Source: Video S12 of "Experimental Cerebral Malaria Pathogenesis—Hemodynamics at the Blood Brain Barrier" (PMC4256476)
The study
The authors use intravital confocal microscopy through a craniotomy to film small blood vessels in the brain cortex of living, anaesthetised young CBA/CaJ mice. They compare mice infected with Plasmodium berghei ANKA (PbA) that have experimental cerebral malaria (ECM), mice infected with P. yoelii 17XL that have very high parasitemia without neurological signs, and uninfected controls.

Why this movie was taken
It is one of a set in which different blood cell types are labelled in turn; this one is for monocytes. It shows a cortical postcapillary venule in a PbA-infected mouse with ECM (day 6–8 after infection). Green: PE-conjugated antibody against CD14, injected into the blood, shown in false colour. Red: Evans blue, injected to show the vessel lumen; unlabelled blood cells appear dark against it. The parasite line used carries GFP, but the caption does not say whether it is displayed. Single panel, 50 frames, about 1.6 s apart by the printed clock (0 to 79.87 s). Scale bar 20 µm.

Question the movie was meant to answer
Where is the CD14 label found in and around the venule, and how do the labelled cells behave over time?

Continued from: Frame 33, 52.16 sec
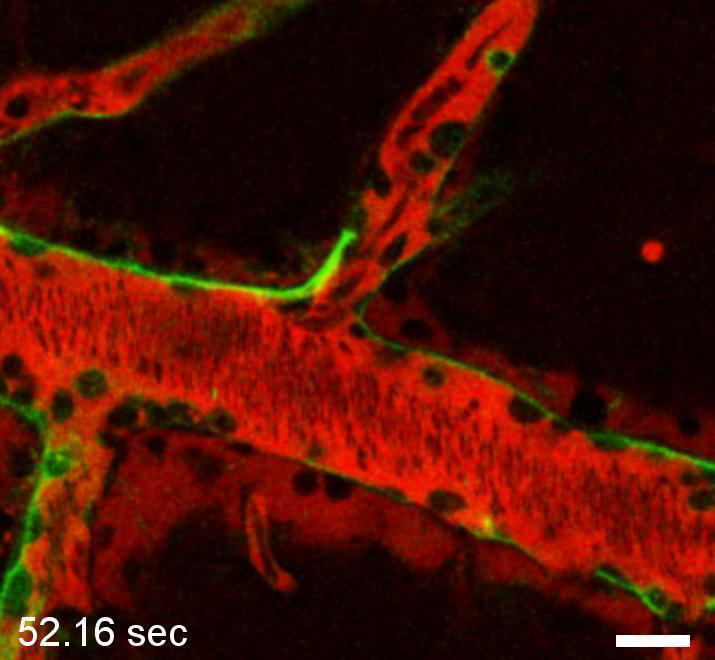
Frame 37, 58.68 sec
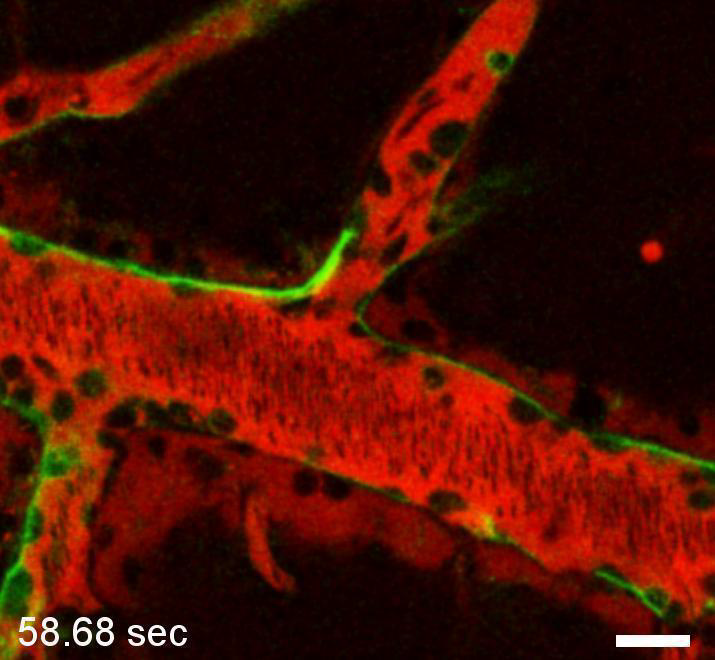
A perivascular cell is reaching away from the venule. The large unlabelled cell against the outside of the upper wall, near the venule's narrower end, puts out a dark process that displaces the surrounding Evans blue and becomes distinct by 58.68 s. The neighbouring perivascular cell and the wall hold still, so this is probably active shape change by a perivascular macrophage or leukocyte, though part of the process may be rising into focus. Just inside the same wall, a faint round shadow beside a larger adherent cell has been darkening for about 25 s, as if another leukocyte were creeping into the plane.

The upper branch passes through another full supply cycle while its arrested leukocytes stay fixed. Erythrocytes run as long files beside the large adherent cell from 53.8 to 57 s and still streak through the mouth. By 58.68 s only short, separate groups remain upstream and the mouth holds mostly plasma. The cross-sectioned capillary gains and loses its red-cell core on alternate scans, and the capillary below the venule loses most of its core by 58.68 s. Its individual red cells may pass between scans, so this shows uneven perfusion rather than stoppage.

Beside the leukocyte cluster at the lower-left branch mouth, an elongated dark cell becomes distinct at 58.68 s; one clear scan cannot establish capture. Narrow labelled objects again appear for single scans, in the venule at 55.42 s and beside the CD14-rich cell at 57.05 s, without sticking.

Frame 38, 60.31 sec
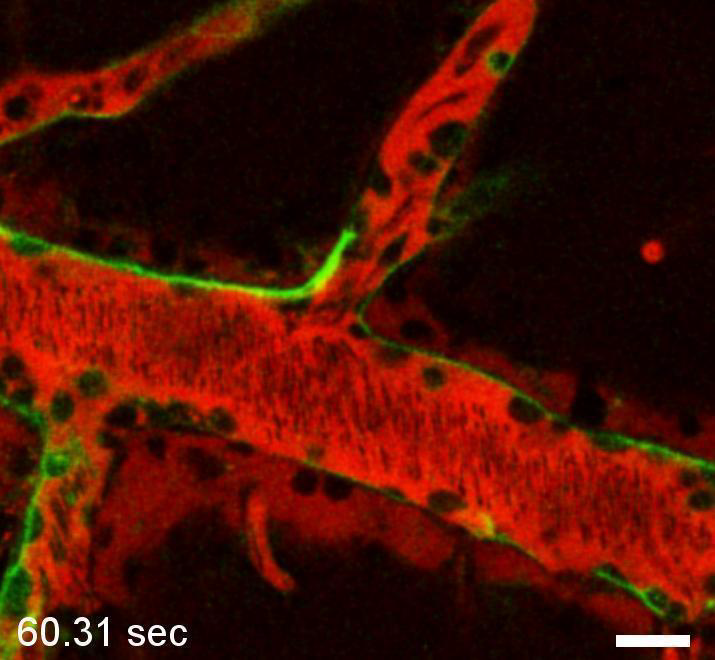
The elongated cell beside the lower-left leukocyte cluster was not captured: it is gone one scan later, while its neighbours keep their positions. It was therefore in transit or only briefly slowed, and recruitment to the cluster remains unseen.

Erythrocytes return to the upper branch as long, curved files beside the large adherent cell, and thin streaks refill its mouth. There, a thin plasma-rich layer separates them from the red cells already in the venule, suggesting that the two streams join in laminar flow without mixing at once.

In the upper-left vessel, several compact dark profiles replace streaks around the fixed round cell, probably erythrocytes that have slowed or turned. The lower-left branch fills with coarser slanted profiles, and a small labelled spot appears among them, again probably in transit. The CD14-rich cell nearby looks rounder, but it stays on the wall and the change is within its usual flicker. The other adherent leukocytes and CD14-labelled wall stretches hold still.

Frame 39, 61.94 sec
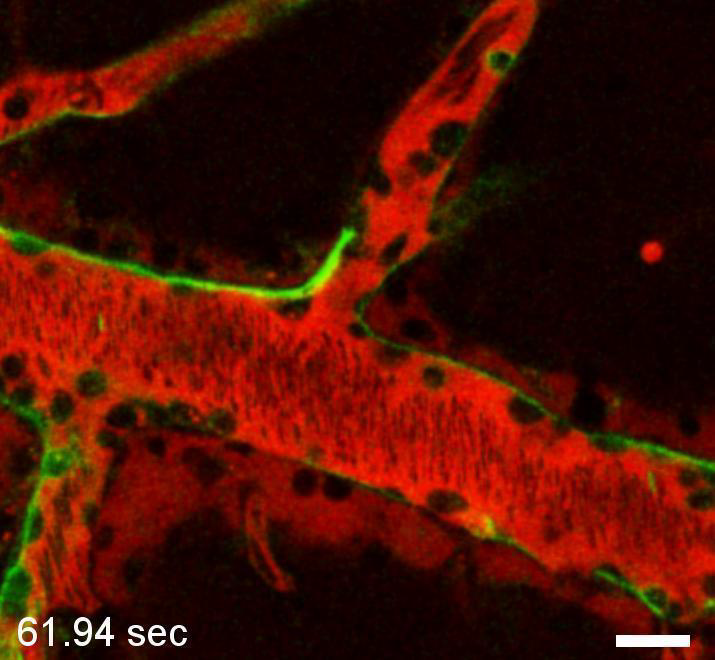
The upper branch's supply drops again: within one scan its mouth and the stretch beside the spindle-shaped cell clear to plasma, while a long erythrocyte file remains upstream, above the large adherent cell. The adherent leukocytes have not moved, so this is another gap in delivery rather than a new blockage.

With the streaks gone, a dark, roughly triangular body stands out under the strongly CD14-labelled bend at the mouth. It has occupied that corner, equally dark, in every scan since the start, while red cells came and went beside it. It is therefore most likely a flattened adherent leukocyte, or a small group of them, rather than trapped erythrocytes.

The capillary below the venule regains a thin red-cell core. In the upper-left vessel, most compact profiles leave and a curved, ring-like one appears, while the round cell stays in place.

Two narrow labelled objects, far apart along the venule, lie in its stream parallel to the smeared erythrocytes, again probably in transit. The CD14-labelled wall is unchanged.

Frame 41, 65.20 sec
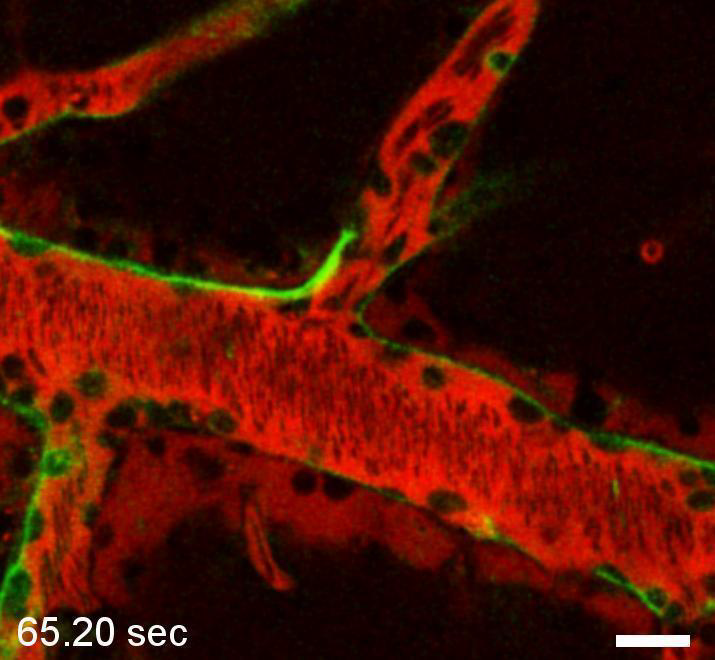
Erythrocytes return to the upper branch within two scans, again without any movement of the leukocytes that narrow it. At 63.57 s a thin streak and a rounded profile about 5 µm across, probably a single slower or face-on erythrocyte, enter the mouth that had held plasma. By 65.20 s the rounded profile is gone, elongated erythrocytes lie opposite the large adherent cell, and streaks run past the spindle-shaped cell to the venule. Such quick refilling fits bursts of upstream delivery.

The dark body under the strongly CD14-labelled bend keeps its place through both scans. Passing erythrocytes blur its lumenal edge, so its apparent thinning by 65.20 s need not be a change in the cell.

The cross-sectioned capillary regains its red-cell core, and the core in the capillary below the venule becomes more distinct. A narrow labelled object about 5 µm long appears in the narrower part of the venule at 65.20 s, again probably in transit, while the CD14-labelled wall and rimmed cells stay fixed.

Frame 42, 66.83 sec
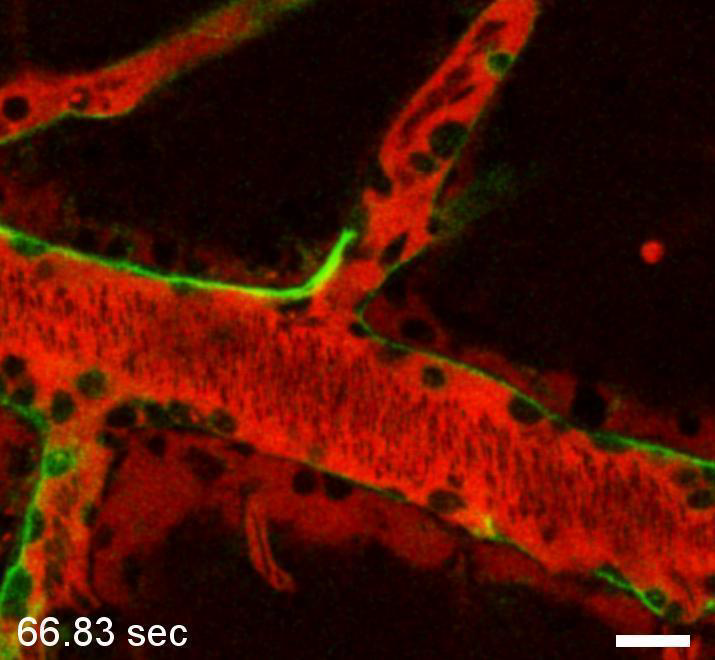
The upper branch is between erythrocyte deliveries again: plasma fills most of its outlet and mouth, while a long red-cell file is still upstream opposite the large adherent leukocyte. That cell, its smaller neighbour and the spindle-shaped cell have not moved, so the narrowed channel stays open and the gap lies in how erythrocytes are spaced along it.

With the mouth largely cleared, the dark body under the strongly CD14-labelled bend is again distinct, about 8 µm long and flattened against the wall. It has outlasted every refill and clearance since the start, which fits an adherent leukocyte.

In the lower-left branch, fine streaks give way to coarser, rounder profiles, suggesting that its erythrocytes have slowed or turned. The cross-sectioned capillary loses its red-cell core, while the capillary below the venule keeps one. The narrow labelled object in the narrower part of the venule is gone, confirming transit, and the CD14-labelled wall is unchanged.

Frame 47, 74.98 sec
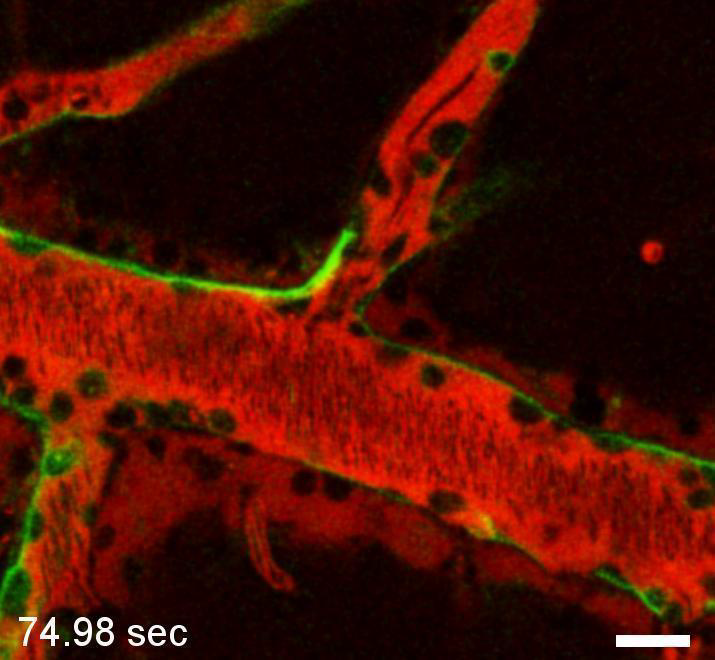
Erythrocytes return to the outlet of the upper branch after a gap of several scans, and again no adherent leukocyte moves to let them through. The outlet holds mostly plasma until about 72 s, then streaks fill its mouth at 73 s and coarser red-cell profiles by 75 s. Throughout the gap, files remain beside the large adherent cell, so this is not a simple lapse in supply: red cells may also have left between scans or passed above or below the optical section.

On the venule's lower wall, a faintly CD14-labelled round cell that had looked steady is now losing contrast from scan to scan without moving along the wall. It is probably rolling or creeping out of the optical section; abrupt detachment would have removed it within one scan. The dark body under the strongly CD14-labelled bend keeps its place.

In the lower-left branch, erythrocytes change from coarse profiles to long slanted streaks, suggesting faster flow. A narrow labelled object about 11 µm long lies along that branch at 68 s and is gone by the next scan, passing the CD14-rich cell without capture. The leukocyte cluster and CD14-labelled wall stay fixed.

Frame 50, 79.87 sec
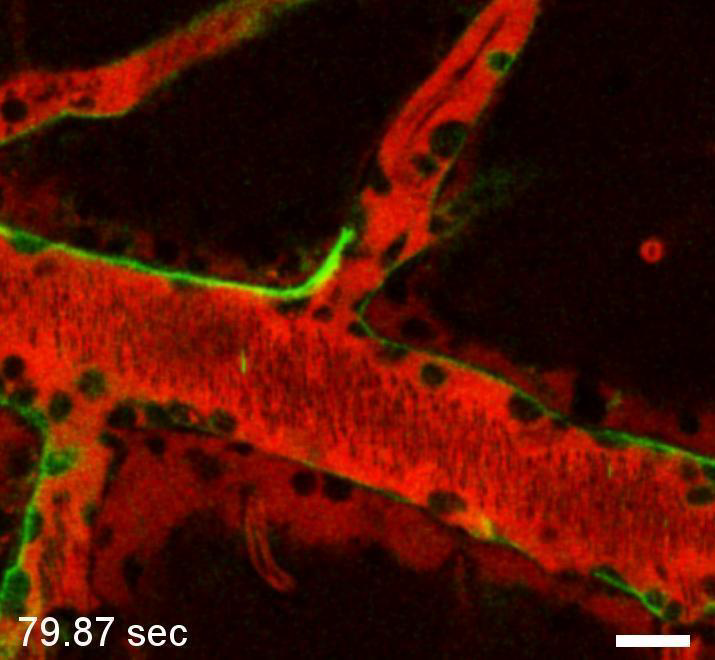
Most arrested leukocytes end the movie where they began, displaced by less than 1 µm, so most adhesion here is firm for at least 80 s. Sustained crawling at 10 µm/min would have carried a cell about 13 µm, and none moves that far. A few change slowly: the upper-left round cell has crept about 2.6 µm since its arrest, and the large cell's smaller neighbour in the upper branch about 1.6 µm. The unlabelled cell beside the large one at the venule's narrower end is now clearly in the plane, while the faint cell on the lower wall has almost gone. The perivascular cell outside the upper wall keeps its extended process.

The erythrocytes keep changing: in the upper branch a broad group becomes long files that reach the mouth by 78 s. The outlet then clears to plasma, except for a small rounded profile at the mouth, probably a slower or face-on erythrocyte. The lower-left branch's long streaks also break up, suggesting sparser or slower flow.

A narrow labelled object about 6 µm long crosses the venule at 79.87 s, with no sign of capture. The strongest label stays on the wall, fitting endothelial CD14 or bound antibody, though flattened monocytes and nonspecific binding remain possible. Only some adherent leukocytes are labelled. Perivascular dye does not visibly increase, so ongoing leakage is unresolved.

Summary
In this inflamed cortical venule, leukocytes stay attached to the wall and narrow the path for blood, while red cells move around them. From 0 to 79.87 s, most wall-bound cells shift by less than 1 µm, including the cluster at the lower-left branch mouth and a flattened dark cell under the strongly labelled bend. This fits firm adhesion, probably involving LFA-1, since blocking it removed most adherent leukocytes in ECM (PMC3486917). Attachment is not all permanent: a small unlabelled cell lodges beside a CD14-rimmed leukocyte at about 39 s and is gone by 52.16 s. The adherent cells narrow the upper branch without plugging it. Red cells cross it in bursts, reaching the outlet at 19.56 and 60.31 s and leaving mostly plasma there at 42.38 and 79.87 s. Capillaries gain and lose red-cell cores, and a wide cell seen at 35.86 s clears by 37.49 s. Evans blue around the venule suggests plasma leakage before filming, and its level stays flat. Unlabelled cells there may be leukocytes or resident macrophages.

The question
Largely answered. The strongest CD14 label lies in thin stretches along the venule and branch walls, fixed in place from 0 to 79.87 s and dimming only slightly. Weaker rims mark some adherent leukocytes, while others have almost none; 0, 19.56 and 79.87 s show this best. Labelled cells mostly stay arrested. One faintly labelled cell on the lower wall fades from about 60 s, more like leaving the plane than sudden release. Narrow objects 4–6 µm long pass without capture (48.90 and 79.87 s); they could be GFP parasites or CD14-bearing fragments, and a companion anti-CD4 movie of an ECM mouse shows none so bright. The wall label is most probably endothelial CD14. The same antibody leaves the wall unlabelled in the P. yoelii companion movie, anti-CD4 does not outline it in ECM, and the same group reports luminal endothelial CD14 in postcapillary venules only in ECM, not in P. yoelii or uninfected mice (PMC3486917). This movie alone has no isotype control or endothelial marker, so local flattened monocytes cannot be excluded.

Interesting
First, some cells move slowly. An unlabelled perivascular cell outside the upper wall shifts about 2 µm during the first 40 s, then extends a process away from the vessel, clear from 58.68 s. The round cell in the upper-left vessel creeps about 2.6 µm from 19.56 to 79.87 s, and another cell gradually enters the plane beside an unchanged neighbour at the venule's narrower end from about 30 s. This could be perivascular and intraluminal crawling; confidence is moderate for the movement, low for cell identity, since monocytes were not seen to extravasate in another ECM study (PMC4102563) and a small focus change could contribute. Test with 20–30 min z-stacks and leukocyte and macrophage reporters.

Second, the strong wall label ends abruptly just inside the upper branch, whose own wall is much dimmer. Endothelial activation may differ locally, or a flattened cell may end there; moderate confidence in the pattern, low in its cause. Test with isotype antibody, endothelial co-labelling and Cd14-deficient bone-marrow chimeras, checking parasitemia because CD14 loss itself protects most mice from ECM (PMC2728507).

Third, red-cell delivery to the narrowed upper branch fluctuates while the obstruction stays fixed. Upstream partial blockage could cause this; moderate confidence, given slow sampling and a single plane. Test with fast line scans upstream and downstream, before and after blocking leukocyte adhesion.

